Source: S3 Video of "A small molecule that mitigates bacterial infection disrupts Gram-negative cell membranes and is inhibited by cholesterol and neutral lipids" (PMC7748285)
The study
The authors examine how a small molecule, JD1, picked from an image-based compound screen, affects the bacterium Salmonella Typhimurium, host cells and membranes, using infected cultured cells, broth cultures, liposomes and mice.

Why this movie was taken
It is one dose in a live-imaging series (DMSO control and several JD1 concentrations). RAW 264.7 mouse macrophage-like cells were infected with S. Typhimurium SL1344 carrying a chromosomal sifB::gfp reporter, so green reports GFP from the bacteria; the grey image shows the cells (probably transmitted light; not stated). Gentamicin was in the medium against bacteria outside cells. This well received 0.18 µM JD1; the printed label reads "D13 0.18 uM" (D13 is not explained, presumably JD1). Single panel, confocal, 40x; fluorescence was collected as five planes over 15 µm and shown as maximum projections. One frame every 30 min; printed clock 0 to 16 hours, with 0 at compound addition, about 2 h after infection. Scale bar 20 µm.

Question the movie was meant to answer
At this dose, how do the bacterial GFP signal and the macrophages change, if at all, over time?

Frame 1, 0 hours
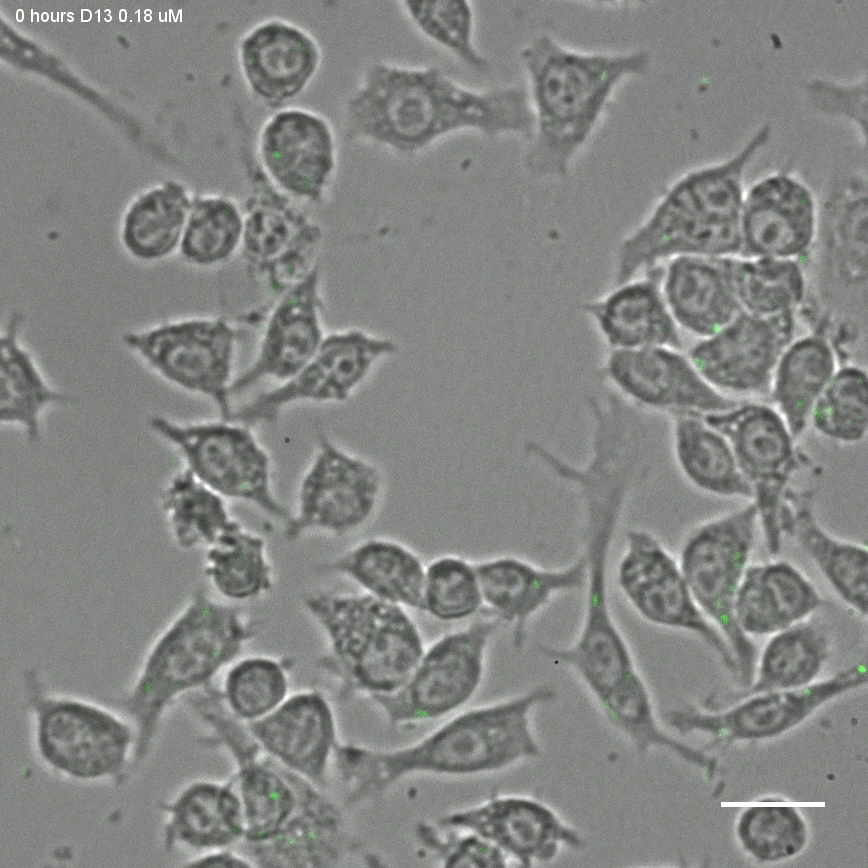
These RAW 264.7 macrophages have taken up Salmonella and, about two hours into infection, hold only small, scattered bacterial loads. From other work, engulfed Salmonella survive in a membrane-bound vacuole, where acidity and scarce nutrients switch on the SPI-2 virulence programme. That programme builds a secretion system that injects effectors across the vacuole membrane, helping the bacteria maintain this niche and replicate. sifB encodes one such effector, so GFP reports both bacterial presence and promoter activity; brighter signal later could mean more bacteria, stronger expression or both. Gentamicin enters host cells poorly, so it mainly prevents growth outside them.

The experiment asks whether 0.18 µM JD1 limits this intracellular population or harms its host. At compound addition, GFP appears as faint dots, singly or in small groups in the cytoplasm and processes of some macrophages, as expected for single bacteria or tiny clusters early in induction. Many cells show none, but uninduced bacteria would be invisible. Most macrophages look healthy, spread or compactly rounded with clear nuclei and smooth edges. A touching pair is shrunken and ragged, probably dying; since JD1 has only just been added, that damage likely predates it.

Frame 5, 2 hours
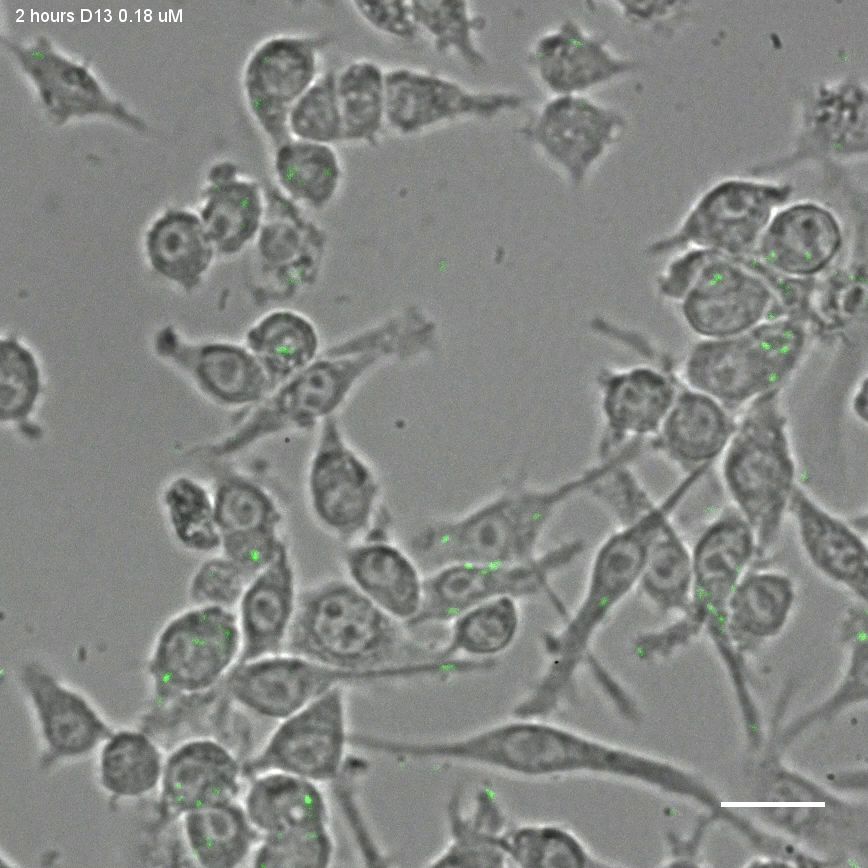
The intracellular Salmonella are switching on more sifB-driven GFP, so many are still making protein two hours after 0.18 µM JD1 was added. More macrophages now hold visible dots, several hold many, and total GFP has roughly doubled, building gradually. Promoter induction and GFP build-up inside acidifying vacuoles probably explain much of this, since in other work replication in macrophages starts after a lag; early division may add to it. The signal stays in discrete dots, so no macrophage is yet filled with bacteria.

Most macrophages still function: they crawl, extend long processes and divide. At least three round up and split into two, and several daughters have respread. One parent, near the top, carried faint GFP, so the dose permits division of infected as well as signal-free hosts. The ragged pair degenerates into a dark, shrunken body and a pale remnant, supporting the earlier reading of death. In the crowded cluster, a GFP-containing cell turns compact, and a ragged one then lies nearby, possibly another death.

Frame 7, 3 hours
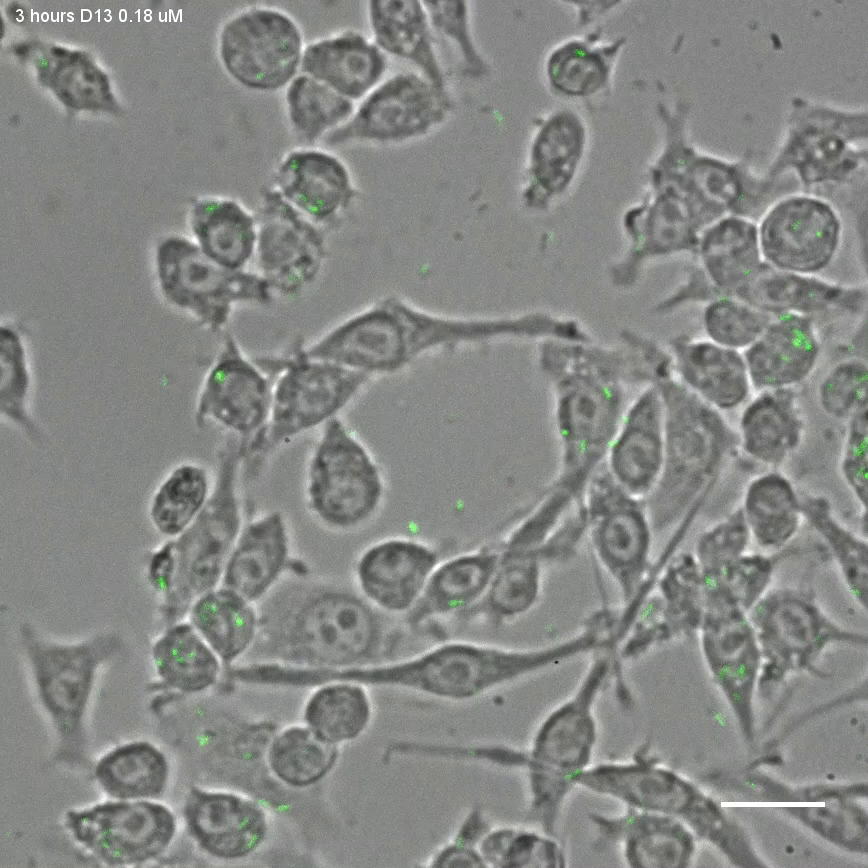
The Salmonella keep producing sifB-driven GFP, but unevenly. One macrophage in the crowded cluster now holds a brighter clump, and its neighbour further out carries many bright dots, while other cells stay faint or show none. The clump suggests several bacteria close together, through local division or vacuole clustering. Total GFP rises by nearly half in this hour, still from a low level. A few dots lie in the open space between cells, perhaps bacteria released from hosts or never engulfed, and lasting GFP does not prove they are alive.

Macrophages continue to divide. A large, rounded infected cell beside the dark dead body is replaced by two smaller, touching cells, both with GFP dots, so division probably shared its bacteria between daughters. A compact, signal-free cell nearby likewise yields two round ones. Dividing this way can spread infection and dilute load per cell without any bacterial killing.

Where I suspected a death in the crowded cluster, no clear corpse remains, so that reading weakens. Some infected cells below it look granular and ragged, possibly stressed.

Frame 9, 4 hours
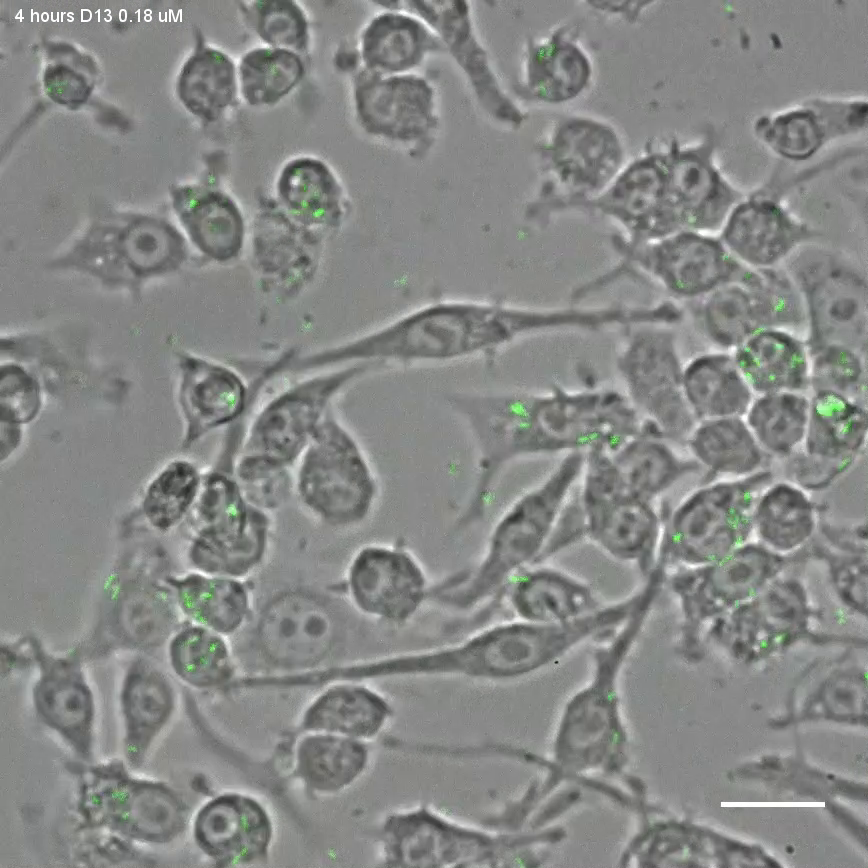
The Salmonella are beginning to build dense local accumulations in a few hosts. In the heavily loaded macrophage at the outer edge of the crowded cluster, scattered dots give way to a bright clump several micrometres wide, and the spread cell beside the open space gains a smaller clump and short rods. Division with rising sifB expression probably contributes, but vacuoles can also be gathered together. The clump I noted at 3 hours supports that caution: the cell in its place now carries dispersed dots. Many macrophages still show little or no signal, so 0.18 µM JD1 has not visibly stopped the brightest infections.

The hosts mostly hold up. Two large, rounded infected cells have been replaced by smaller ones, probably through division, though crowding hinders tracing. Below the cluster, ragged infected cells now show clear nuclei and one has smoothed out, so my stress reading weakens; its neighbour stays granular. The earlier corpse persists.

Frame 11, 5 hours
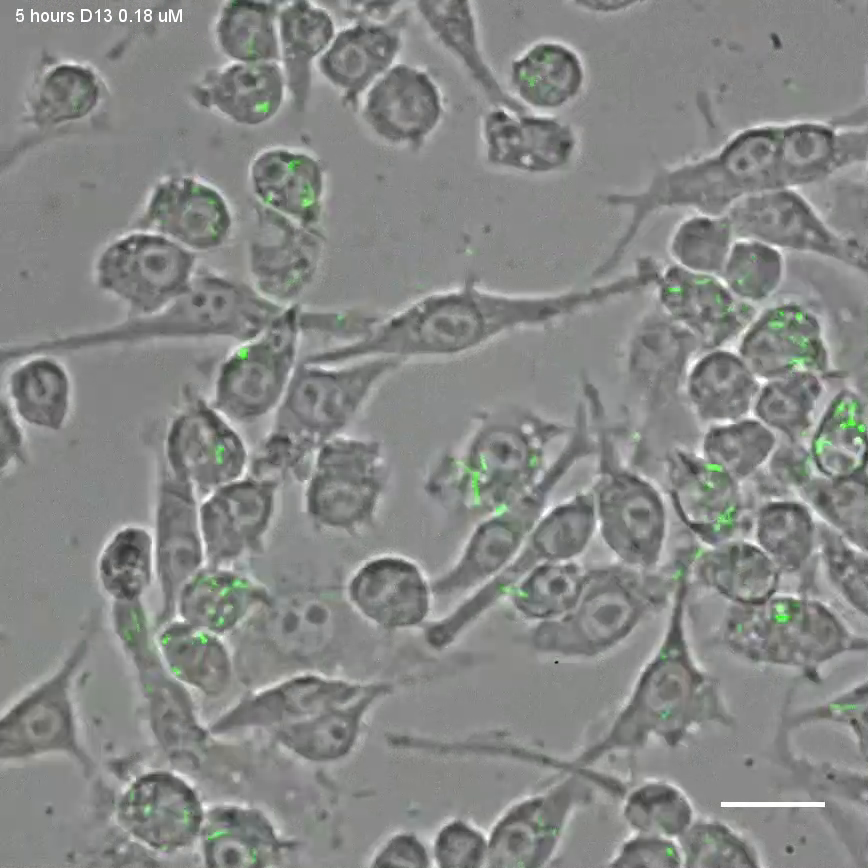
The Salmonella accumulate sifB-driven GFP while being moved about inside their hosts. Total signal rises by about a third in an hour, mostly in the crowded cluster's lower part, where several hosts now hold brighter, more distinct rods. In the heavily loaded macrophage at the cluster's outer edge, the dense clump breaks into several bright patches around the cell; a similar loosening occurs in the spread cell beside the open space. So those clumps were not fixed colonies. Vacuoles are probably being moved by host motors and cell reshaping, alongside replication or stronger expression. A few streaks several micrometres long could be elongated bacteria or rods end to end.

That spread host pulls in and becomes ragged and granular while keeping its nucleus, which suggests stress, though not yet death. Below the cluster, a granular infected cell stays intact around a compact bright clump. Above it, a large signal-free macrophage is replaced by two small, round ones, probably by division, so 0.18 µM JD1 still permits host proliferation.

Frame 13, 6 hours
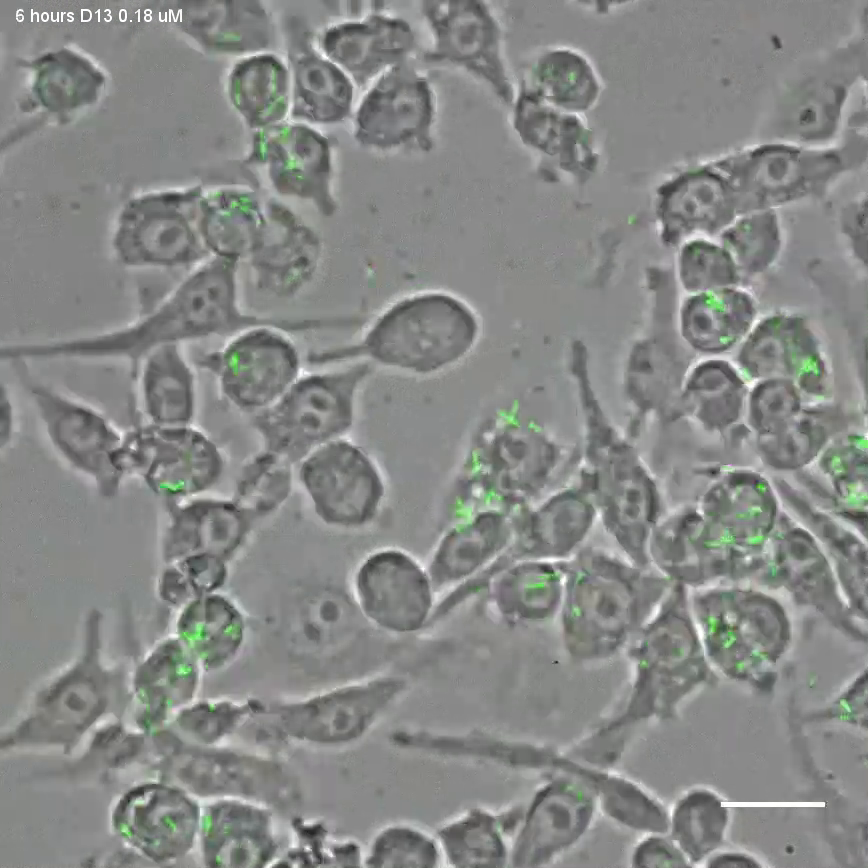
The Salmonella are probably replicating while sifB-driven GFP keeps accumulating, with total signal up by about a third in this hour. The gain is shared by hosts below the crowded cluster and on the other side of the open space, though many cells remain without signal. Below the cluster, the granular host that held one compact clump now carries several bright patches and many short rods. It remains intact, first rounding and then enlarging, so this load has not visibly broken its membrane. Straight streaks about 5 µm long in a small neighbouring host again fit elongated bacteria or rods end to end.

The stressed spread macrophage beside the open space is losing a clear outline, while its bright bacteria lie along its margins. Its nucleus remains faintly visible, so flattening is as plausible as membrane failure.

A long, signal-free macrophage keeps its process for half an hour, then pulls it in and swells into a smooth oval, probably preparing to divide. A new dark, jagged body at the lower edge suggests a death, though a corpse could have drifted in.

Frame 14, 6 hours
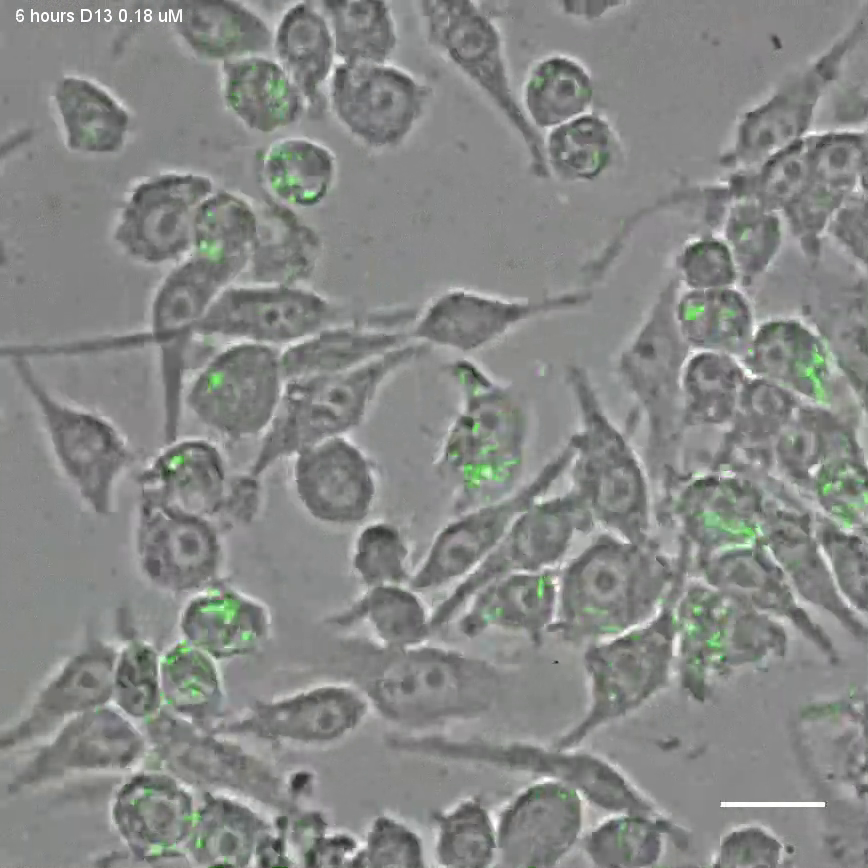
Uninfected-looking macrophages keep proliferating at 0.18 µM JD1, while Salmonella persist in a loaded minority. In the half hour since the last frame (the clock shows whole hours), a smooth, rounded, signal-free cell beside the open space is replaced by two small touching cells, one already extending a process, so it very probably divided. The swollen oval I expected to divide gives way to a spindle-shaped cell with another slender cell alongside, which fits division, though respreading among neighbours is possible.

The stressed infected macrophage contracts into a smaller body with a clearer outline, its bacteria packed toward one end. That favours earlier flattening over membrane rupture, but shrinkage could still precede death. Below the crowded cluster, the granular host turns ragged, with GFP confined to one side. Near the top, by contrast, a ragged cell becomes smooth and round, showing that raggedness can be reversible. Bright rods cluster more tightly in some hosts, but overall GFP gains little, so redistribution explains this better than a burst of growth.

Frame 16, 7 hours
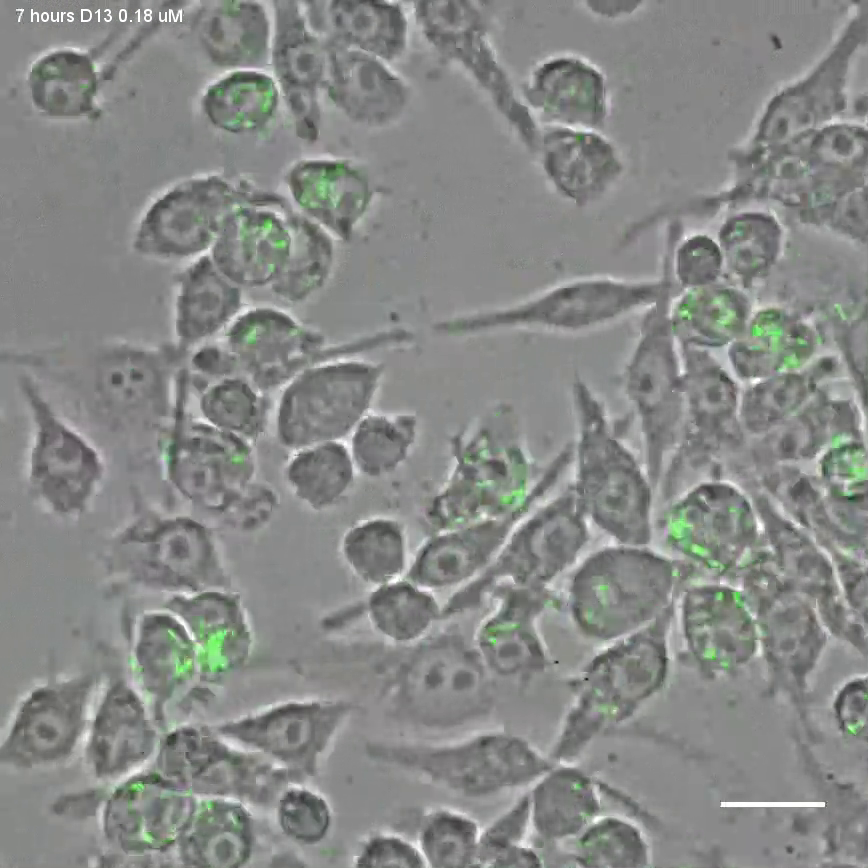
The Salmonella keep gaining sifB-driven GFP, about a quarter more over this hour and in all parts of the field, so replication or stronger expression continues in hosts that remain active at 0.18 µM JD1. The densest GFP is now in a pair of pressed-together infected macrophages on the far side of the open space, packed beside their contact. Below the crowded cluster, a heavily loaded host rounds into a smooth sphere with bacteria massed on one side, then enlarges within half an hour as they spread along its edge. Within this cell, vacuole repositioning explains the change better than growth.

The ragged host beneath it is smooth and compact, next to a signal-free cell with its own nucleus. My "GFP confined to one side" was therefore probably two adjoining cells, or a host dividing unequally. The stressed macrophage stretches, then contracts into a ragged body, so it can still reshape itself.

A smooth, signal-free sphere becomes two small, touching cells, very probably by division. A large infected neighbour loses its visible nucleus and becomes a smooth oval, possibly entering mitosis.

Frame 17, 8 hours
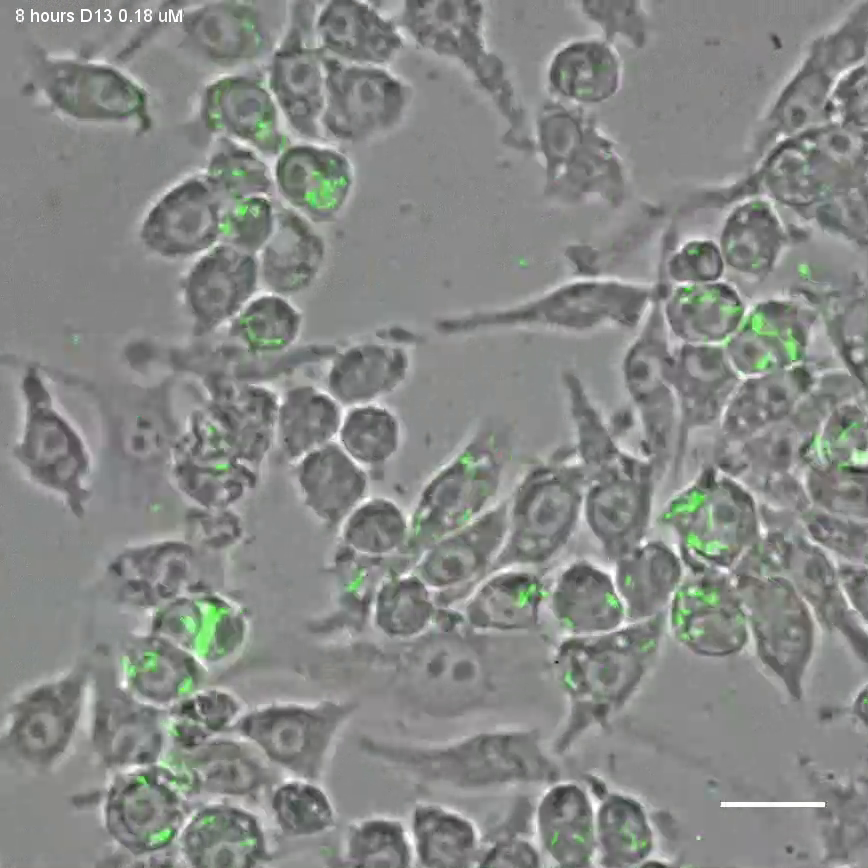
The infected macrophages are still cycling at 0.18 µM JD1, and they pass Salmonella to their daughters. The large, smooth oval below the crowded cluster, which I suspected was entering mitosis, is replaced by two smaller, touching cells. One carries several GFP patches, the other only a small spot. Bacterial vacuoles are probably split by chance according to position, so division can make a lightly loaded cell without bacterial killing.

The stressed macrophage beside the open space is smooth and elongated again, its bacteria lined along its margins. I gave too much weight to its possible death; its raggedness was reversible.

The heavily loaded host above the dividing cell now holds thicker GFP clumps, and the infected pair across the open space has a dense band near its contact. GFP also climbs in less loaded groups, including those near the top, so the population as a whole still seems to grow or express more, with clustering adding the local brightness.

Across the open space, an infected macrophage and its neighbours become coarsely lumpy without clear nuclei, possibly dying.

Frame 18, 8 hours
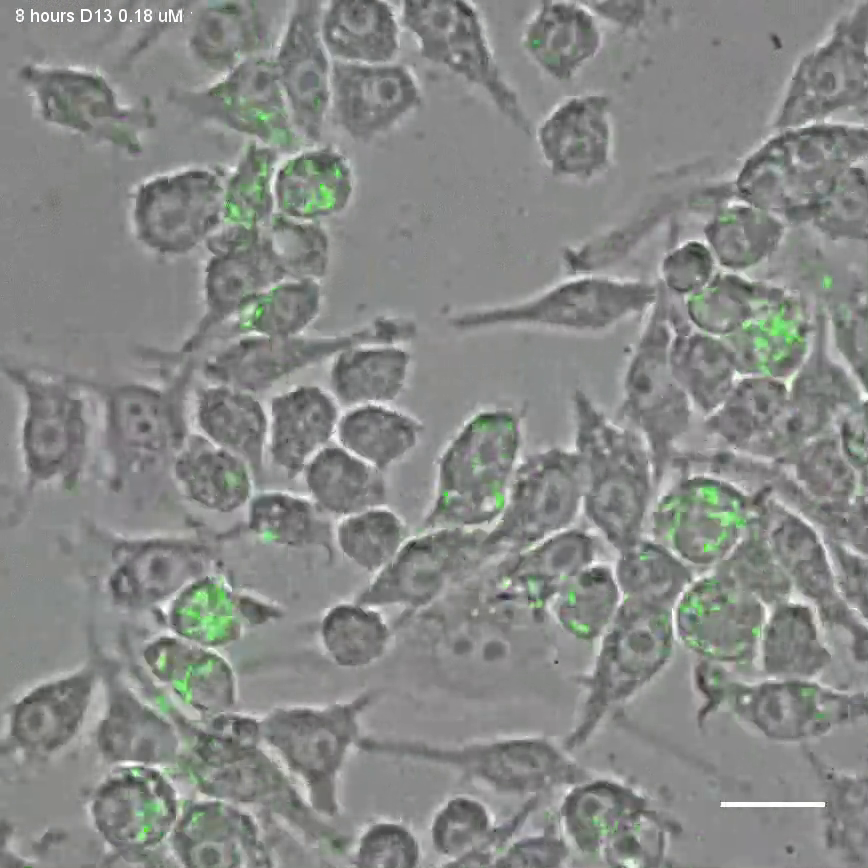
The infected macrophages are mainly reshaping, which redistributes their Salmonella without a clear jump in total GFP over this half hour. Below the crowded cluster, the heavily loaded host rounds from an angular cell into a smooth sphere, and its thick clumps give way to patches around the rim. The infected cell beneath it also swells into a smooth sphere. Both could be approaching mitosis, though rounding alone has often been reversible here. In the cluster, another loaded host's marginal clumps scatter across the cell, and the dense band in the pair across the open space breaks into finer patches. Vacuole movement explains such rapid loosening better than growth or killing.

The lumpy macrophages I thought were dying are replaced by separate, clearly outlined cells, one with faint GFP, so that reading was probably wrong. The formerly stressed host shortens into a smooth oval, still carrying bacteria. An infected macrophage stretches in from the edge of the field, so bacterial load does not prevent spreading. Near the top, a smooth infected cell becomes ragged, of uncertain fate.

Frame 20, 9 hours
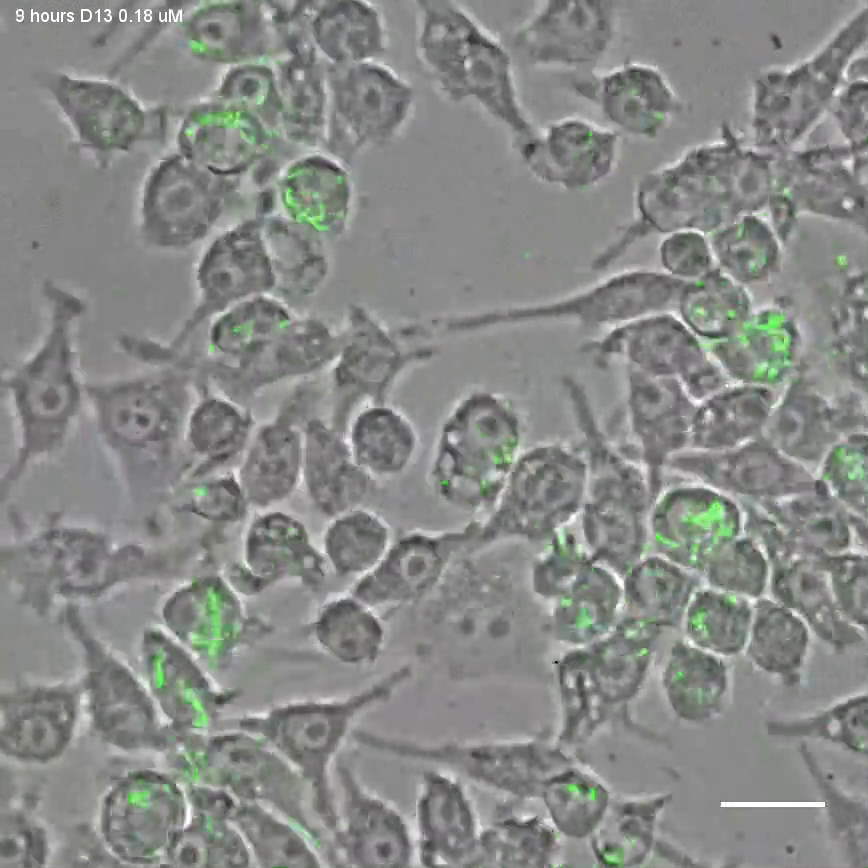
The infected macrophages keep dividing at 0.18 µM JD1, while their Salmonella gather into dense masses in a few hosts. Below the crowded cluster, the lower of the two infected spheres becomes two smaller cells within half an hour. Both keep GFP, one more than the other, so this rounding was very probably mitotic and the bacteria were shared unequally. The sphere above does not divide: its scattered rim patches condense into one thick clump beside the nucleus, then the cell flattens. In the infected pair across the open space, bacteria coalesce into long bands as one host stretches into a spindle. Vacuole clustering best explains such rapid change, with slow replication probably adding to it.

A small infected macrophage near the dividing cell rounds around a pale, vacuole-like interior, then becomes an irregular body, possibly dying. The formerly stressed host flattens and contracts again, now with pale vacuoles, so stress remains possible. A ragged, faintly infected cell near the top regains a clear outline.

